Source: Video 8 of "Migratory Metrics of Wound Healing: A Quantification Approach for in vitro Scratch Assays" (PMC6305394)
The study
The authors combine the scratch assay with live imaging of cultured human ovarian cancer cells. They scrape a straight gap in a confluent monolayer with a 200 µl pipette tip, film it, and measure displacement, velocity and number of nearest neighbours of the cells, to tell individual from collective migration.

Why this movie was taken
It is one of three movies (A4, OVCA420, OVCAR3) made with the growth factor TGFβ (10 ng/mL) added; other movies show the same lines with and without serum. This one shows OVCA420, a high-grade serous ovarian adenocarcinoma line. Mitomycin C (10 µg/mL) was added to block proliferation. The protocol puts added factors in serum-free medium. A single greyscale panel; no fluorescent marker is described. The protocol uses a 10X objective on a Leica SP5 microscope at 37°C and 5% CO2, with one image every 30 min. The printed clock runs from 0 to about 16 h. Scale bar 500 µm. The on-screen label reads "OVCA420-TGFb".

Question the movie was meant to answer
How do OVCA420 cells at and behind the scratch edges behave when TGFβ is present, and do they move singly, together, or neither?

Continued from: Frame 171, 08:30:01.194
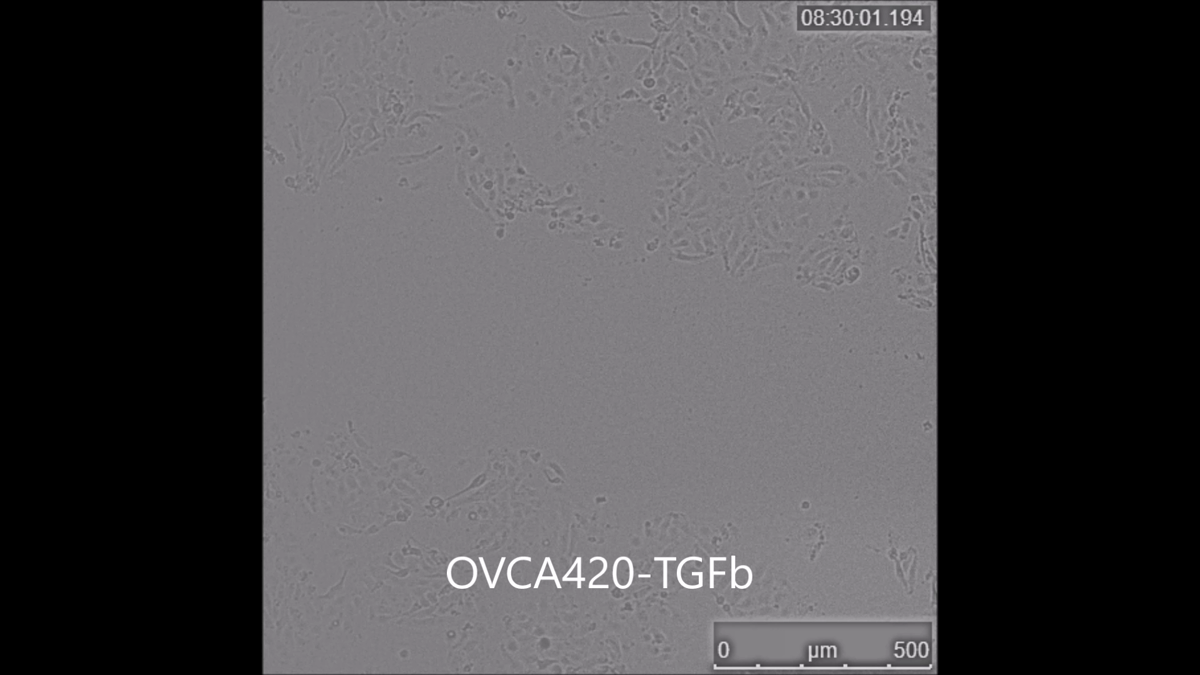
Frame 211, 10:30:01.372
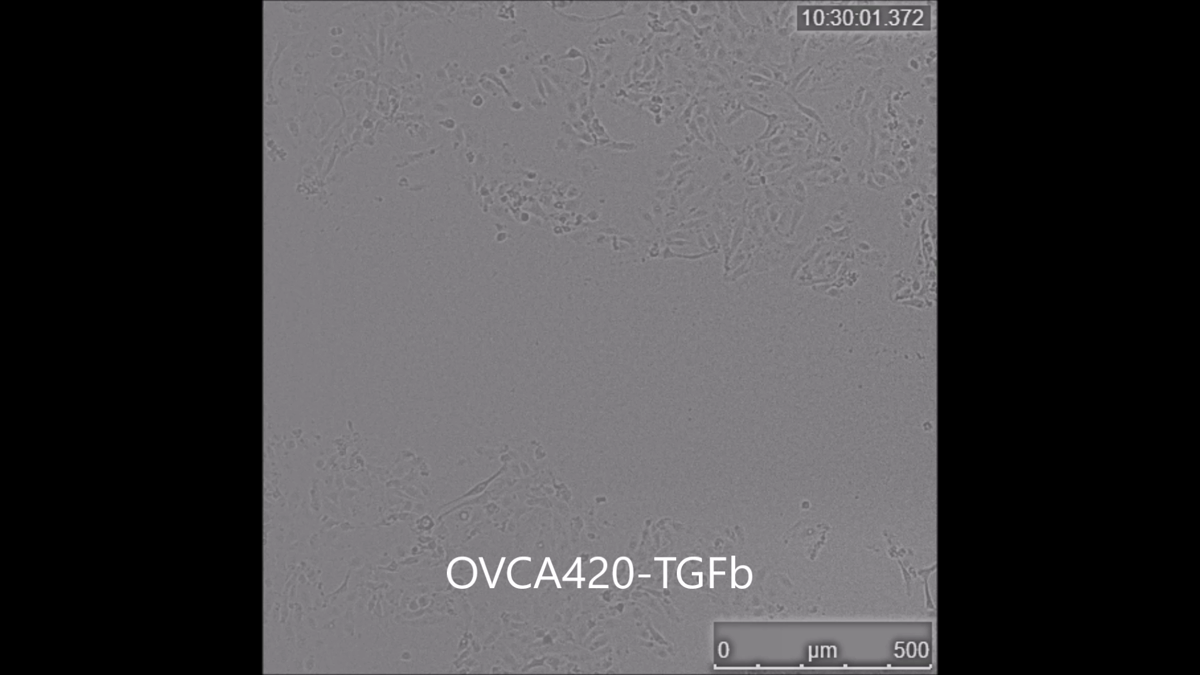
The OVCA420 cells show a clear solitary move between islands of the upper sheet. At 8:30 a small cell still touches the far-end island; by 9:00 it stands free, then shifts steadily toward the neighbouring island, about 50 µm in 90 min. That steady course suggests crawling. It does not head for the wound, which narrows only locally: the forward stretch of the lower edge is now roughly 75 to 120 µm beyond its start, having crept about 10 µm per hour.

At the end of the upper margin nearest the first holes, the border draws back further while the small outer knot stays put, now tied to the sheet by a chain of stretched cells. Tension along this thin link is likely to weaken its junctions.

Beside the small cell's path, a large rounded cell at the margin is replaced by 9:00 by a knot of small, granular bodies that persists. Apoptotic blebbing is the likeliest reading; mitomycin damage or serum withdrawal could cause it as readily as TGFβ.

At the lower edge, the spindle stretches from about 115 to nearly 200 µm, and its edge-lying counterpart at the upper margin lengthens too. Both stay among neighbours, so probably protrusion at their ends outpaces release of their adhesions. TGFβ may favour this elongation.

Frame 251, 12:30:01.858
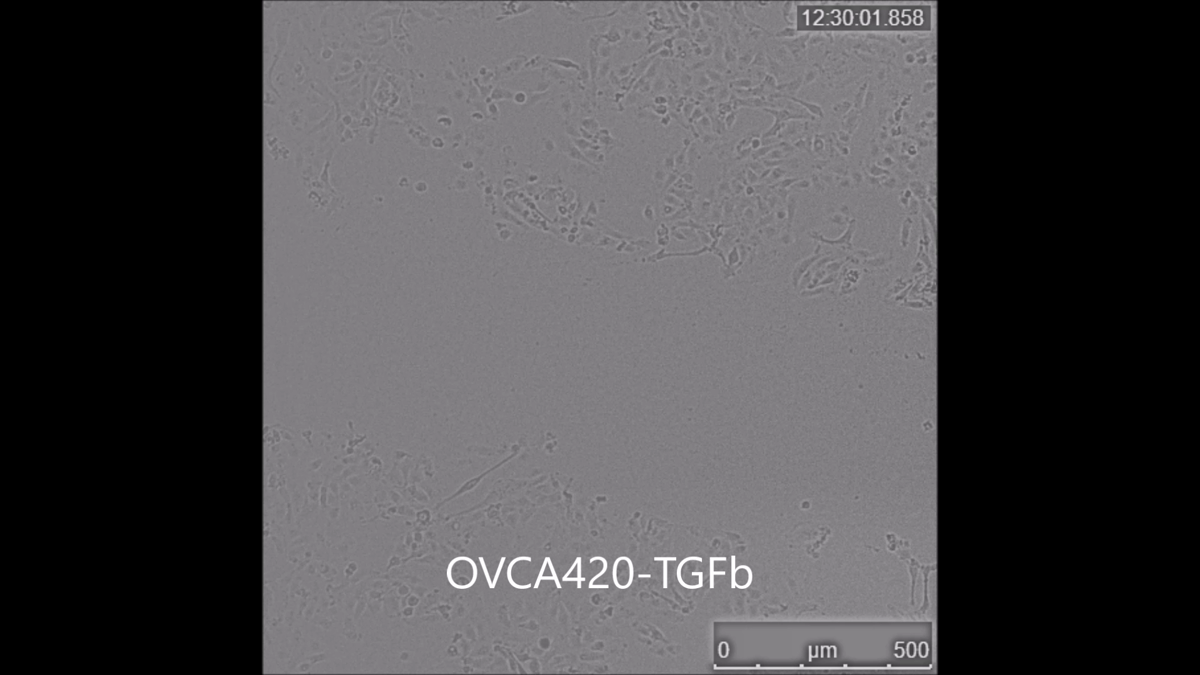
The OVCA420 cells are losing local cohesion, and two pieces of the margins come away into the wound. At the end of the upper margin nearest the first holes, the outer knot thins its last link to the sheet and by 12:30 stands as a separate small group, while the border behind it has receded. At the lower edge, the cell leading the forward stretch separates by about 11:00 and then sits alone ahead of the main row. Contraction of the groups behind and weakened junctions probably both contribute. TGFβ could favour this, as could serum withdrawal or mitomycin stress.

Behind the upper edge, part of the sheet that was flat and nearly continuous becomes sparser, with rounder bodies and clearer spaces, and an elongated cell in another opening is replaced by a rounded one.

The cell crossing between islands has flattened against its neighbours by 11:00, so its short trip ended in rejoining a group. Beside it, a cell takes a crescent shape with two arms, suggesting tension between anchored ends. At the margin, a cell rounds up by 11:30, then gives way to branched shapes by 12:30, suggesting reversible detachment.

The lower-edge spindle reaches about 230 µm, its outer tip gaining roughly 40 µm obliquely toward the gap. Its body stays put, so this is extension, not a leader pulling followers.

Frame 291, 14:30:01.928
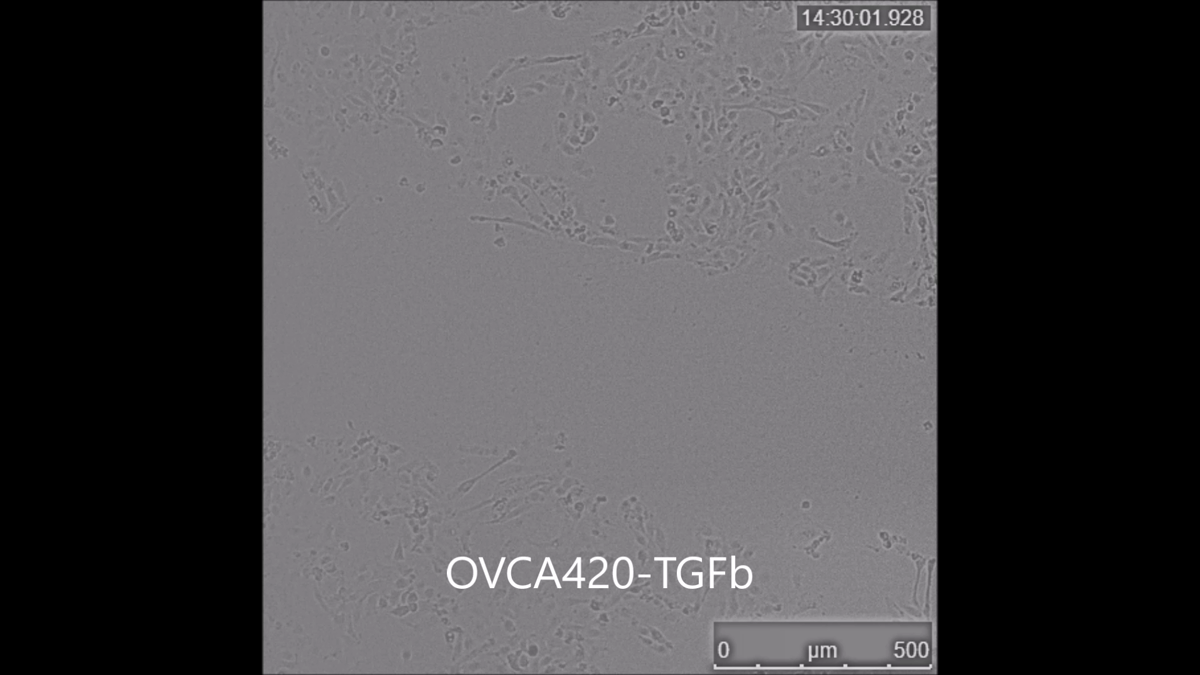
The OVCA420 cells are now behaving unevenly: the small group that left the upper sheet spreads forward as a unit, while most cells behind the margins stretch, recoil and bunch. The detached group flattens into several elongated cells lying side by side, and its front gains roughly 35 µm into the gap. The lone cell ahead of the lower sheet shifts about 20 µm, mostly along the border. So a few cells travel together and one alone, but no continuous front forms and most of the wound stays open.

The lower-edge spindle shortens from about 230 to 160 µm as its inner arm draws in. Its outer tip stays near where it was and the cell body does not move forward, so rear adhesions probably released without crawling.

At the upper edge, the branched cells pull in their arms by 13:30 and settle into a flatter, smoothly curved border, while another spindle, roughly 180 µm long, appears by 14:00 farther along, mostly parallel to the wound. Behind it, cells in the opening bunch into a compact cluster, and the far-end island contracts as well, which suggests that cohesion and actomyosin tension outweigh spreading there. The granular knot beside that island persists, supporting death. TGFβ may promote the stretching, but these frames cannot assign it.

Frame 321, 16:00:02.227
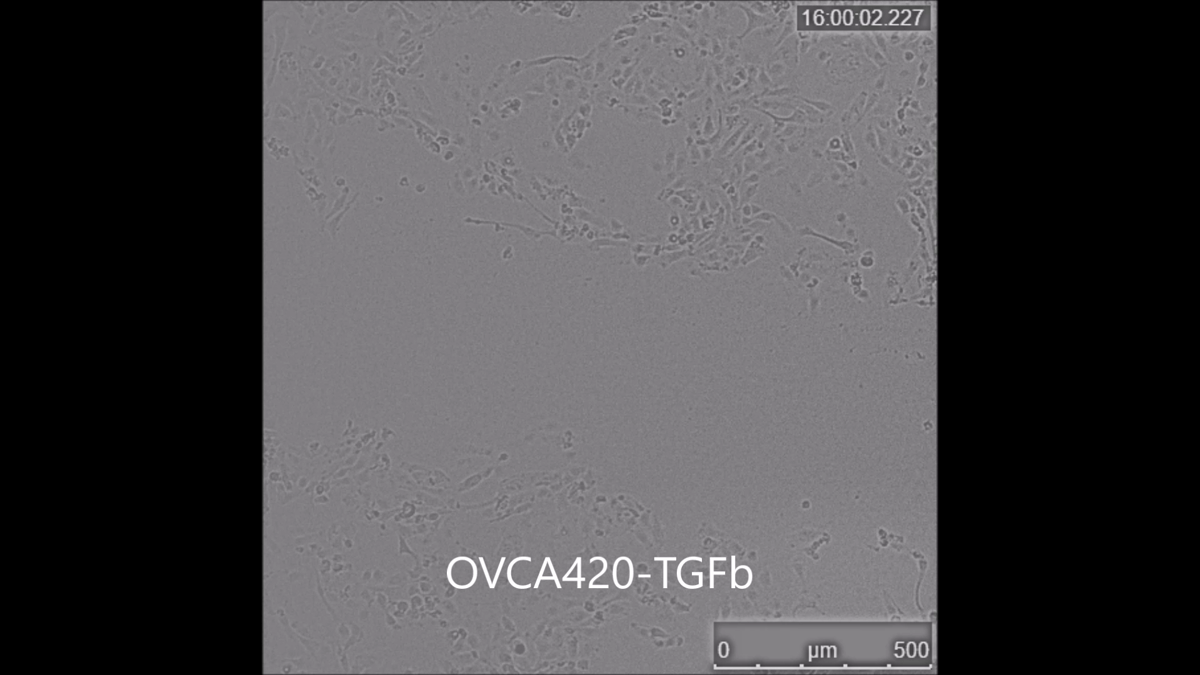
The OVCA420 cells end with a wound that has been invaded only in patches. The group detached from the upper sheet keeps its elongated cells together and its front gains about 20 µm more, ending some 150 µm beyond the original border, while the border beside it has receded by roughly 100 µm. At the forward stretch of the lower edge, the outermost cells, including the lone one, lie about 130 to 160 µm ahead of the starting line. Taken across most of its length, the gap has narrowed by only about an eighth. Group contraction and local invasion therefore happen side by side.

One small ragged cell off the upper clump, the same one that was rounded earlier, shifts about 30 µm, mainly into the gap, with no followers.

The lower-edge spindle shortens to about 130 µm, and its outer tip also withdraws by roughly 25 µm, so its gain was reversible extension. Nearer the scale bar, one of two long thin cells recoils by 15:30, and the stranded cluster beside it loses its connecting process. Beside the far-end island, the crescent cell straightens into a spindle, probably because pull between its anchored ends shifted. Across from it, a margin cell sends a curved arm toward that island, away from the wound.

TGFβ's part cannot be isolated from this movie alone.

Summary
OVCA420 cells hold their groups together by junctions and grip the substrate through integrins, so advance requires coordinated protrusion, traction and rear release. Here that coordination appeared only in patches. In the first 1.5 h, cells re-attached, clumped and regrouped at both margins. From about 2 to 10.5 h one stretch of the lower edge crept forward by roughly 10 µm per hour as connected cells, while many cells elsewhere lengthened along the edge or into holes. A rounded cell off the upper edge moved about 125 µm between 3 and 7 h, and another small cell crossed between islands at 9–11 h. From about 8 h the upper margin nearest the first holes drew back by roughly 100 µm, while a small group beside it was left outside, came free by 12.5 h and spread on into the gap. At about 11 h the leading cell of the lower stretch separated. One lower-edge spindle reached about 230 µm at 12.5 h and shrank to about 130 µm by 16 h. Granular knots and thinning areas suggest some death or detachment.

By 16 h most of the gap was still open: it had narrowed by about an eighth along most of its length, but from about 590 to 410 µm at the forward lower stretch.

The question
With TGFβ present, most OVCA420 cells did neither: they reshaped within groups, without a continuous front. The minority that moved did both, as short connected stretches or a detached group, and as a few single cells. The frames at 3.5, 8.5, 12.5 and 16 h show this best.

The paper's other OVCA420 movies help. Serum-free with mitomycin, the line forms an unbroken sheet whose gap narrows by roughly 200 µm, a third or more, in 16 h. With serum, many single cells enter the gap. So serum withdrawal and mitomycin alone do not prevent sheet closure, which makes a TGFβ contribution plausible. But the serum-free sheet started denser and more continuous, and each is one field, so the comparison is not matched. In another ovarian line, OVCAR3, TGFβ promoted migration over 72 h while cells kept an epithelial shape and E-cadherin (PMC4180856), so loss of junctions cannot be assumed here. The movie answers the question partly: it shows the behaviour, but not its cause.

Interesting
1. Spindles stretch and recoil without carrying the body forward (lower edge, 8.5–16 h). Protrusion may outpace rear release until tension wins. I am confident of the shape cycle, not the mechanism. Faster imaging with paxillin and actin reporters, plus ROCK or myosin inhibition, would test it.

2. The same margin advances and retreats: a group breaks away into the wound while the sheet beside it draws back (upper edge, 8–16 h). Contraction may tear weak junctions, leaving well-anchored cells outside. I am confident of the separation, less so of whether the group crawls or mainly spreads. E-cadherin imaging, tracked nuclei and a barrier insert, which avoids scraping, would help.

3. Groups contract and granular bodies persist behind the edge (9–16 h), so weak closure could partly reflect poor viability. Death is likely but unproven. A live caspase-3/7 reporter, with TGFβ, mitomycin and serum varied separately at equal starting density and a TGFβ-receptor inhibitor added, would identify the cause.

